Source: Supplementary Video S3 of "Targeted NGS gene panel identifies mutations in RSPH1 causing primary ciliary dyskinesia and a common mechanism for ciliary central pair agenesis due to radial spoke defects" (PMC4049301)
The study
The authors sequence a panel of candidate genes in people with a clinical diagnosis of primary ciliary dyskinesia (PCD), an inherited disorder of motile cilia, and examine respiratory cilia from selected patients by electron microscopy, immunofluorescence and high-speed video.

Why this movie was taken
It records live cilia on nasal epithelium from patient PCD-282 III:1, a woman homozygous for a nonsense variant (c.85G>T; p.Glu29*) in RSPH1, a gene for a radial spoke head protein. Cells were taken from the inferior turbinate with a brush or rhinoprobe and viewed at once by light microscopy at 37°C. Single greyscale panel, no fluorescent marker; the ciliated edge is seen from the side. Companion movies show a top view, a second patient and an unaffected control. 150 frames; frame rate, playback speed and scale are not given.

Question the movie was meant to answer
How do the cilia along this edge move, if at all, in waveform, amplitude and coordination, when viewed from the side?

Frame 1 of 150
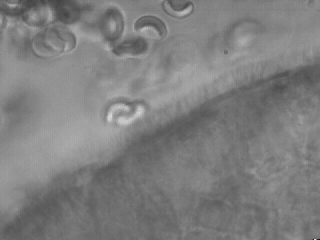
This is a strip of nasal epithelium whose multiciliated cells carry a dense fringe of motile cilia on their apical edge, facing fluid that holds stray red blood cells, probably released by the brushing. In a healthy airway each cilium makes a fast, nearly straight power stroke and a curved recovery stroke, and neighbours beat slightly out of phase, so waves travel along the surface and push mucus. Dynein arms slide the nine outer doublets of the axoneme. Radial spokes, contacting the central pair, help decide which dyneins act and when, and so shape the bend. RSPH1 belongs to the spoke head. A homozygous stop at codon 29 probably removes nearly all the protein, so the test is whether dyneins that lack normal spoke control can still produce a full, coordinated stroke.

At this moment the fringe is present along much of the edge, so these cells have built cilia. Where they are resolved, the cilia stand fairly upright and parallel, with no obvious deep bends or wave crests. One frame cannot tell beating from stillness. The refractile, curled body at the ciliary tips, probably one or two deformed red cells, could report forces from the cilia or from fluid flow.

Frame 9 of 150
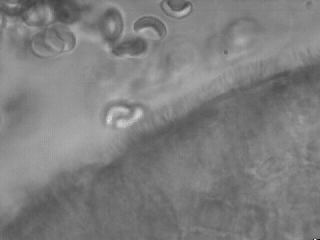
The cilia are alive and moving, though along most of this edge the swing is small. The curled red cell resting at their tips travels down along the epithelium and toward the cell surface by about a seventh of a cilium's length, and the cilia just beneath it tilt the same way. Several free red cells farther out also drift down along the epithelium, by roughly half as much. The cilia therefore probably stir the fluid layer as well as pushing what they touch. Beside the curled cell, shafts become easier to resolve as nearly straight rods, and those at the far upper end of the fringe also swing down along the epithelium. No deeply curved recovery stroke appears.

This fits dyneins that still slide doublets but mostly build a shallow bend, as might be expected if spoke heads lacking RSPH1 pass on central-pair signals poorly. It could also be one slow phase of a larger stroke, so amplitude needs the return movement. With no frame rate, beat frequency cannot be given.

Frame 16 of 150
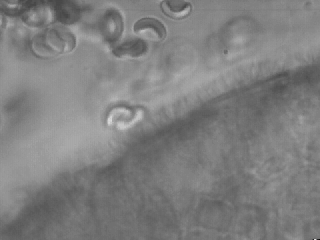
The cilia reach the end of one swing here and begin to reverse. The curled red cell stops moving down along the epithelium about midway and starts back, while still sinking toward the cell surface by roughly a tenth of a cilium's length. The shafts beside it are at their clearest as nearly straight rods, and the fringe keeps almost the same height. At the far upper end, shafts swing back up along the epithelium by about a fifth of a cilium's length, while cilia beneath the curled cell are still finishing their downward tilt. The two ends of the edge are therefore not in step. Probably the dyneins are reversing doublet sliding without the deep bend that would bring the tips down to the cell surface.

Free red cells also shift, mostly toward the epithelium and by about half as much as the curled cell, so the fluid around the cilia is moving gently too. No crest is seen crossing the fringe.

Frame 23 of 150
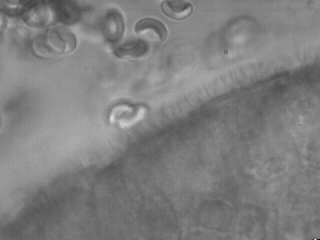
The cilia now swing back, and one patch makes a much larger movement than the rest. At the far upper end of the fringe, shafts sweep up along the epithelium by roughly two-fifths of a cilium's length while staying nearly straight, so some cilia here can make a substantial swing. Cilia beneath the curled red cell start upward too, but only by about a tenth, and a patch between the two still tilts slightly the other way. The dyneins are clearly driving movement, while its size and timing differ between patches.

The curled red cell reverses with the cilia beneath it. It holds nearly still at first, then slides up along the epithelium and slightly outward by roughly a sixth of a cilium's length. Free red cells move less, and mostly toward the surface, so settling does not explain its path and a local push from the cilia probably does. Beside it, shafts blur and then resolve again as upright rods, with fringe height almost unchanged. Some may be swinging out of the focal plane, so a side view could underestimate the stroke.

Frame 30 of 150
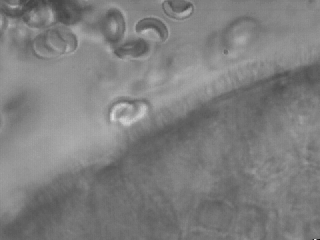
The cilia beneath the curled red cell carry on swinging up along the epithelium, and the cell goes with them. It moves up along the surface and outward by about a seventh of a cilium's length, while the gap in its curl narrows. The shared direction supports a push from these cilia. Several free red cells shift the same way along the epithelium by about a third as much, so the surrounding fluid moves with them to a lesser degree.

At the far upper end, the large upward sweep slows to a stop. Nearly straight shafts beside the curled cell soften, then resolve again with slightly different tilts, while those farther along the fringe sharpen at other moments. Neighbouring patches are therefore probably at different points of their swing, although shafts crossing the focal plane would look similar. Fringe height barely changes and no deep recovery bend forms. Poor spoke-head control could limit how far the bend develops.

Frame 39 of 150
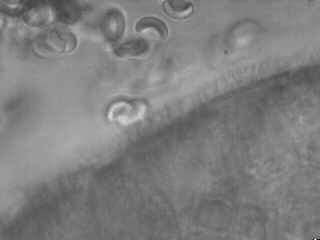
The cilia along most of the edge keep making small, stiff swings, and neighbours now look less alike in tilt. Farther along the fringe from the curled red cell, shafts resolve as nearly straight rods, and by the end a few lean toward or away from one another. At the far upper end, the shafts have turned and sweep back down along the epithelium, while a patch nearer the middle tilts slightly up. This fits poor phase coordination between cilia, although overlapping shafts at different depths could exaggerate it. Tips stay at almost the same height, so the bend remains too shallow for a normal power and recovery stroke.

The curled red cell turns too. It stops moving up along the epithelium and drifts back down and farther outward, by roughly a tenth of a cilium's length. The free red cells also move outward, by about half as much, so this part of its path is shared with the surrounding fluid.

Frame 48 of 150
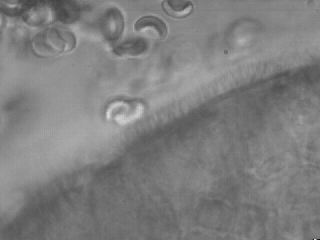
The cilia now complete one full swing and begin to show a rhythm. The curled red cell drifts down along the epithelium and outward by about an eighth of a cilium's length. This brings it back along the edge to where it was in the first frame, after a loop down, in, up and out again. Several free red cells move outward by nearly the same amount as it does, so cilia and surrounding fluid probably oscillate together. The downward part of its movement is mainly its own, and the cilia beneath it have begun to tilt that way.

At the far upper end, shafts finish their sweep down along the epithelium. Farther along the fringe from the curled cell, the splayed shafts give way to a closer, more parallel row, so the splay was transient and fits swings passing in and out of step. Tip height hardly changes along most of the edge, and I see no deep recovery bend.

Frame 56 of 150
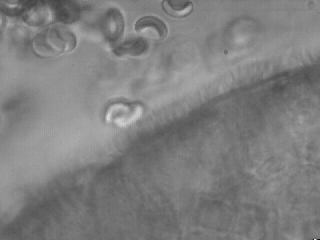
The cilia begin a second swing. Beneath the curled red cell they tilt down along the epithelium by roughly a tenth to a fifth of a cilium's length, and the cell moves with them, down along the surface and toward it, by about a seventh. Free red cells shift much less. This repeats the direction of the opening frames, so a recurring ciliary push explains it better than chance rolling. At the far upper end, shafts have already turned and start up along the epithelium, so the two regions move in opposite directions at the same time.

The shafts beside the curled cell start out distinct, then gradually lose contrast, while a few farther along the fringe stand out as short, nearly straight rods. Tips keep almost the same height there. Dyneins are probably still sliding doublets with a shallow bend, and swings out of the focal plane could explain the uneven contrast. There is no sustained, directional transport along the epithelium.

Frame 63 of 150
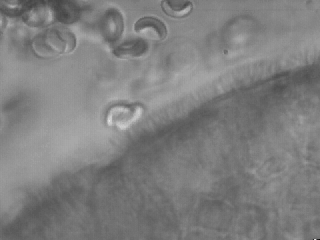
The cilia repeat the earlier turn of their swing, with patches clearly out of step. At the far upper end, shafts sweep up along the epithelium by more than a quarter of a cilium's length, staying nearly straight. Beneath the curled red cell the cilia still tilt down by about a tenth. Shafts beside that cell, indistinct at first, become resolvable by mid-interval and stand close to perpendicular to the cell surface. Their tips neither sweep down nor curl, so any doublet sliding produces little bend in this plane, although a swing toward or away from the viewer would be missed.

The curled red cell sinks toward the cilia by about an eighth of a cilium's length and stops moving down along the epithelium, while the free red cells shift only slightly. It dips most at its lower, outer parts, so it also tilts or deforms. This is the position it held roughly 50 frames ago, which points to a repeating beat.

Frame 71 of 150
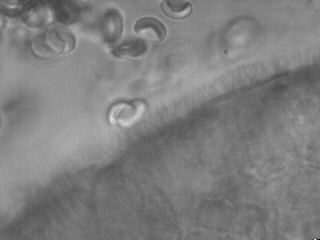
The cilia beneath the curled red cell reverse and push it again. Over the first half of the interval the cell barely moves, then it slides up along the epithelium and lifts outward, by roughly a fifth of a cilium's length, as the cilia beneath it tilt the same way. The free red cells creep slightly the opposite way, which argues against shared drift as the cause. The same upward move came about 47 frames earlier. A repeating ciliary beat is therefore the likeliest driver, while rolling or elastic recoil may add the rounding of its curl.

The short shafts beneath it, distinct at the start, become less clear as it rises. At the far upper end, the large upward sweep slows, while a patch nearer the middle tilts down along the epithelium, so neighbouring regions are at different phases. Along most of the edge tips keep nearly the same height, with no recovery bend. The force rocks the cell back and forth rather than carrying it away.

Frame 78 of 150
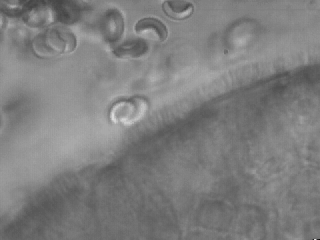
The cilia beneath the curled red cell keep swinging up along the epithelium, by about a sixth of a cilium's length at their tips, and the cell travels with them. It moves mainly along the surface, with only a slight outward lift, by about an eighth of a cilium's length, while its slit-like inner gap opens into a rounder one. Free red cells now shift the same way by about half as much and slightly toward the surface, so the fluid layer follows the cilia. The movement is smooth, but a recording slow enough to show a beat over dozens of frames would make a stroke look gradual, so smoothness does not favour passive rolling.

Shafts beside the cell stand as stiff, nearly straight rods, close to perpendicular to the cell surface. At the far upper end, the sweep reaches its limit and starts to turn. Tips stay at almost the same height along most of the edge, with no recovery bend. Dyneins may be producing only a shallow bend without normal spoke-head control.

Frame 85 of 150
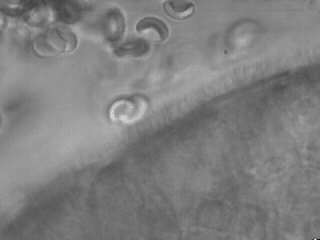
The cilia approach the end of this upward swing, and different patches turn at different times. The curled red cell stops moving along the epithelium and lifts outward by roughly a tenth of a cilium's length as the cilia beneath it slow. At the far upper end, shafts are already sweeping back down along the epithelium. The shafts beside the curled cell stay nearly straight, look clearest midway and then soften, while short shafts appear beneath it. The cell bodies stay equally sharp, so the field has not drifted out of focus. The shafts are more likely swinging through the focal plane. Tips keep their height along most of the edge, with no recovery bend.

Free red cells shift up along the epithelium while the curled cell does not, so they trail its swing instead of sharing one drift. It lifted outward at this point of its previous loop too. The outline still changes, so some tilting or shape recovery probably adds to the ciliary push, and nothing is carried away.

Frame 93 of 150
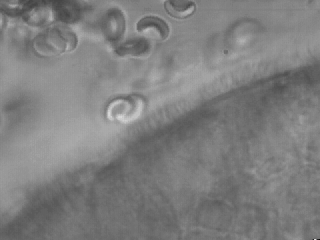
The cilia show again that their patches share a rhythm without sharing a phase. Near the middle of the visible edge, shafts tilt up along the epithelium by about a tenth of a cilium's length, those at the far upper end sweep down, and those beneath the curled red cell hardly move. Next to that cell, shafts come through as a row of stiff, nearly straight rods, distinct by mid-interval, with small changes in tilt and no drop in tip height. Farther up the epithelium, tall upright shafts lose contrast, probably as they swing through the focal plane. No recovery bend forms.

The curled red cell slides steadily down along the epithelium and outward, by roughly a sixth of a cilium's length, and its inner gap lengthens. Several free red cells creep slightly the opposite way, which argues against one common drift. The cell followed this same outward and downward arc about one swing earlier, so it is probably on a second loop of a repeating beat, with no effective clearance.

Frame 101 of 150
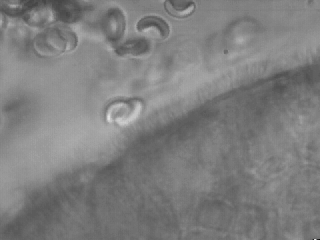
The cilia beneath the curled red cell tilt down along the epithelium by about a seventh of a cilium's length and take the cell down with them. It moves down along the surface and back toward the cilia by about a sixth, while most free red cells hold nearly still. It made the same move about 46 frames ago, in the middle of the previous swing, so settling or chance rolling is a poor explanation. The cilia are probably beating in a steady rhythm, with the red cell riding on it. Its profile also flattens and its inner gap narrows, so it tilts or deforms as it goes.

Beside it, shafts stay stiff and nearly straight while distinct, then blend into the fringe, and shafts in the middle of the edge also become hard to resolve. A patch farther up tilts the opposite way, and those at the far upper end begin another upward swing. Tip height barely changes along most of the edge. Dyneins slide doublets without building a deep bend in this plane.

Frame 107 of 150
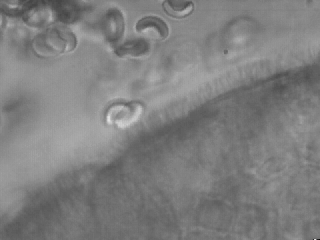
The cilia regain contrast along the fringe, near the curled red cell and farther up at about the same time, as separate, straight, roughly parallel shafts, although the middle of the edge stays hazier. The cell bodies keep the same sharpness, so a focus shift is unlikely. Shafts are probably swinging back into the plane. At the far upper end, shafts sweep up along the epithelium by more than a tenth of a cilium's length, while those beneath the curled cell still tilt down by about a tenth. Similar-looking shafts therefore need not be at the same phase. Tips keep their height along most of the edge, with no recovery bend, so dynein-driven sliding still produces little bend in this plane.

The curled red cell continues toward the surface by about an eighth of a cilium's length, its gap narrowing into a slit. It is reaching the low point of its loop for the third time, roughly 45 frames after the last. A repeating ciliary beat explains this better than settling, and there is no sign of a carrying stroke.

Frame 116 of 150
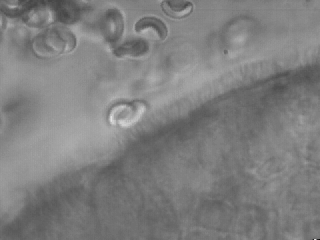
The cilia turn again, with neighbouring patches moving in opposite directions. At the far upper end, shafts sweep up along the epithelium, a patch nearer the middle tilts down, and the cilia beneath the curled red cell pass through their turning point. Shafts beside that cell are distinct as stiff, nearly straight rods until mid-interval, then blend into the fringe, while short, slanted shafts emerge beneath it. Tips keep nearly the same height along most of the edge, and no recovery bend forms. Dyneins are probably driving shallow swings at different phases, with some shafts also crossing the focal plane.

The curled red cell sinks a little more at first, then slides up along the epithelium by roughly a seventh of a cilium's length as the break in its curl closes. Free red cells creep slightly the opposite way, so shared drift is a poor explanation. The upward slide began about 46 frames after the last one. It marks a third push from the cilia beneath and is still not effective transport.

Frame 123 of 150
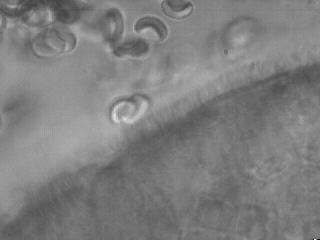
The cilia beneath the curled red cell swing up along the epithelium and carry it farther than in any earlier interval. The cell slides up along the surface and lifts outward by roughly a quarter of a cilium's length in all, while the free red cells barely move. Local pushing therefore explains it better than drift, and it repeats the upward arc of the two earlier swings. The break in its curl, which had closed, reopens as the inner gap rounds, so some rolling or shape recovery accompanies the push.

The shafts beside the cell come out of the haze as a row of stiff, nearly straight rods, with small tilt differences between neighbours, and short shafts beneath it stay resolvable. At the far upper end, the upward sweep has run its course. Tips keep nearly the same height along most of the edge, with no recovery bend, as might be expected when spoke heads cannot time dynein activity normally.

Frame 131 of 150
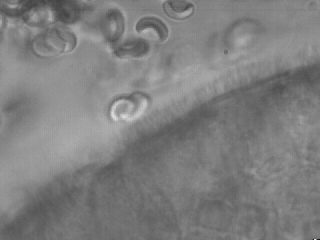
The cilia beneath the curled red cell near the end of this upward swing, and those at the far upper end have turned and sweep down along the epithelium. Shafts beside the curled cell are distinct as nearly straight rods through mid-interval, with slight changes in tilt, then blend into a hazier fringe, while upright shafts farther up the epithelium become clearer. Tip height hardly changes along most of the edge, and no recovery bend forms. Dyneins are probably still sliding doublets without building a deep bend, and the fading more likely reflects a swing out of the focal plane than lost focus, since the cell bodies stay sharp.

The curled red cell's slide up along the epithelium stops, and it lifts outward by roughly an eighth of a cilium's length, as it did at this point of the previous swing. The free red cells now creep up along the epithelium, lagging behind it. This order fits cilia driving the near layer first and the outer fluid following. It is rocking, with no effective clearance.

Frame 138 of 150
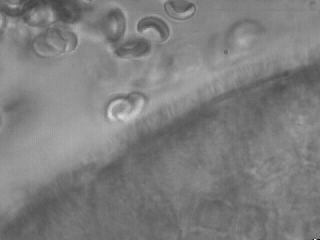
The cilia near the curled red cell change their appearance more than their reach. Its neighbouring shafts are faint at first; by the end a small group a little farther up the epithelium stands out as stiff, slightly slanted rods. A patch nearer the middle of the edge tilts up along the epithelium by about a tenth of a cilium's length, out of step with the curled cell's movement. Tips keep nearly the same height and no recovery bend appears. Dyneins are probably producing shallow bends at different phases without normal spoke-head control, with some shafts entering the focal plane.

The red cell slides down along the epithelium and slightly outward, by roughly a sixth of a cilium's length, and the break in its curl reopens. The free red cells creep the opposite way. This is the same arc it followed one and two swings earlier, so it has nearly traced a third loop. Regular reversals of this kind report a rhythmic beat and argue against sustained transport.

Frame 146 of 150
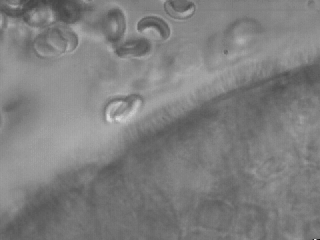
The cilia still swing only slightly along most of the edge, and the shafts nearest the curled red cell lose contrast while those farther up the epithelium stay resolvable as stiff, roughly parallel rods. Clarity therefore differs between patches, and no continuous, uniform row forms. The cell bodies stay equally sharp, so shafts are probably moving through the focal plane at different times. Beneath the curled cell, cilia lower on their shafts tilt slightly down along the epithelium. I see no deep recovery bend. Dyneins probably still slide doublets, with bending limited by faulty spoke heads.

The red cell continues down along the epithelium by about a sixth of a cilium's length and begins to drop back toward the surface, while its profile flattens and its gap narrows to a slit. Most free red cells barely move. It made the same turn from outward to inward near frames 48 and 94, about one swing apart each time. The beat therefore keeps its rhythm, and its rate remains unknown without timing.

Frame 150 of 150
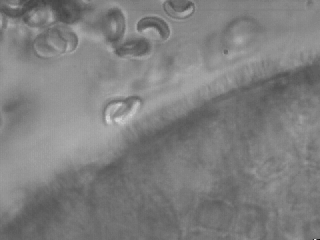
The cilia finish the movie still beating in the same rhythm. The curled red cell moves down along the epithelium and toward the surface, by about a tenth of a cilium's length, as the cilia beneath it tilt the same way, and the break in its curl widens. Most free red cells hold still. The shafts beside it soften, those beneath it become clearer, and upright rods farther up the epithelium stay resolvable. Tips keep their height along most of the edge, and no recovery bend appears.

Overall, these cells have built cilia that beat regularly, about once every 46 frames, but mostly with a small, stiff swing in the visible plane. Cilia at the far upper end sweep about half a cilium's length, and patches run at different phases. The curled cell has made about three loops without being carried away. That fits dyneins working without normal spoke-head control, but the movie alone cannot establish the mechanism, the rate in beats per second or the swing toward the viewer.

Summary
Multiciliated nasal cells move mucus when dyneins slide axonemal doublets and radial spokes help time that sliding, producing a power stroke, a curved recovery stroke and travelling waves. In this patient, an early stop in RSPH1 probably disrupts the spoke heads.

The cells have built a dense ciliary fringe, and it beats rhythmically. Fringe and curled red cell both repeat about every 46 frames, so the movie covers roughly three beats. Along most of the edge the shafts stay nearly straight and swing by only a tenth to a third of a cilium's length, with little change in tip height. Cilia at the far upper end swing farther, about half a cilium's length (frames 11–30 and 54–70).

The curled red cell at the tips rides this beat in closed loops: down and inward (1–16, 48–63, 93–107), up along the epithelium (16–30, 64–80, 108–127), then outward and back down (30–48, 80–93, 127–140). Each loop spans a quarter to a third of a cilium's length. Nearby free red cells oscillate too, by roughly a third to a half as much and later. Neither is carried far by the end.

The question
The movie mostly answers it. In side view the cilia are motile and rhythmic, but stiff and mostly small in amplitude, with no deep recovery bend. In the companion control, tip height varies by about 40% of the fringe height against about 15% here, and local tilt ranges over about 48° against 27° in an equal number of frames. Control cilia lean and bend visibly, so the same view can show a larger stroke.

Coordination is partial. Patches share the period but not the phase: cilia at the far end swing up about 15 frames before those beneath the curled cell, and in frames 56–63 the two regions move in opposite directions. No clear crest links them. Beats per second, the full swing toward the viewer and RSPH1 loss as the cause remain unproven, since frame rate is not given and one patient is shown.

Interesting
1. The beat may be close to normal in rate while abnormal in shape. At 500 frames per second, a rate used in other clinics where normal means run from 10 to 20 Hz (PMC3934921), 46 frames would be about 11 Hz. The control repeats about every 36 frames, so if both were filmed alike the patient would be somewhat slower. Confidence: high for the repeat, low for the rate. Test: obtain the frame rates.

2. The cilia may trace partly circular paths. Shafts sharpen and fade while the cell bodies stay equally sharp, so focus drift is unlikely, and the red cell's outward motion lags its motion along the edge by about a fifth of a beat. Circular motion is reported in people with RSPH1 variants (PMC7147805). Ordinary beating near a wall could also drive loops, and the companion top view shows tip motion without settling its shape. Confidence: low to moderate. Test: track single tips from above.

3. Stroke size and phase vary along one edge. Phase changes in a rough order from the far upper end toward the curled cell, but the middle moves too little to tell a weak travelling wave from independent patches. In these patients one of the three spokes, RS3, is reported intact and about 80% of cilia look structurally normal (PMC7147805), which might leave some patches a larger stroke. Confidence: moderate for the variation, low for its cause. Test: record longer stretches and map phase and amplitude cell by cell.

4. The beat stirs fluid without carrying the red cell away. The cilia may exert force that cancels over each beat, or mucus may tether the cell. Confidence: high for no sustained transport here, low for its cause. Test: track microbeads over patient and control cilia.

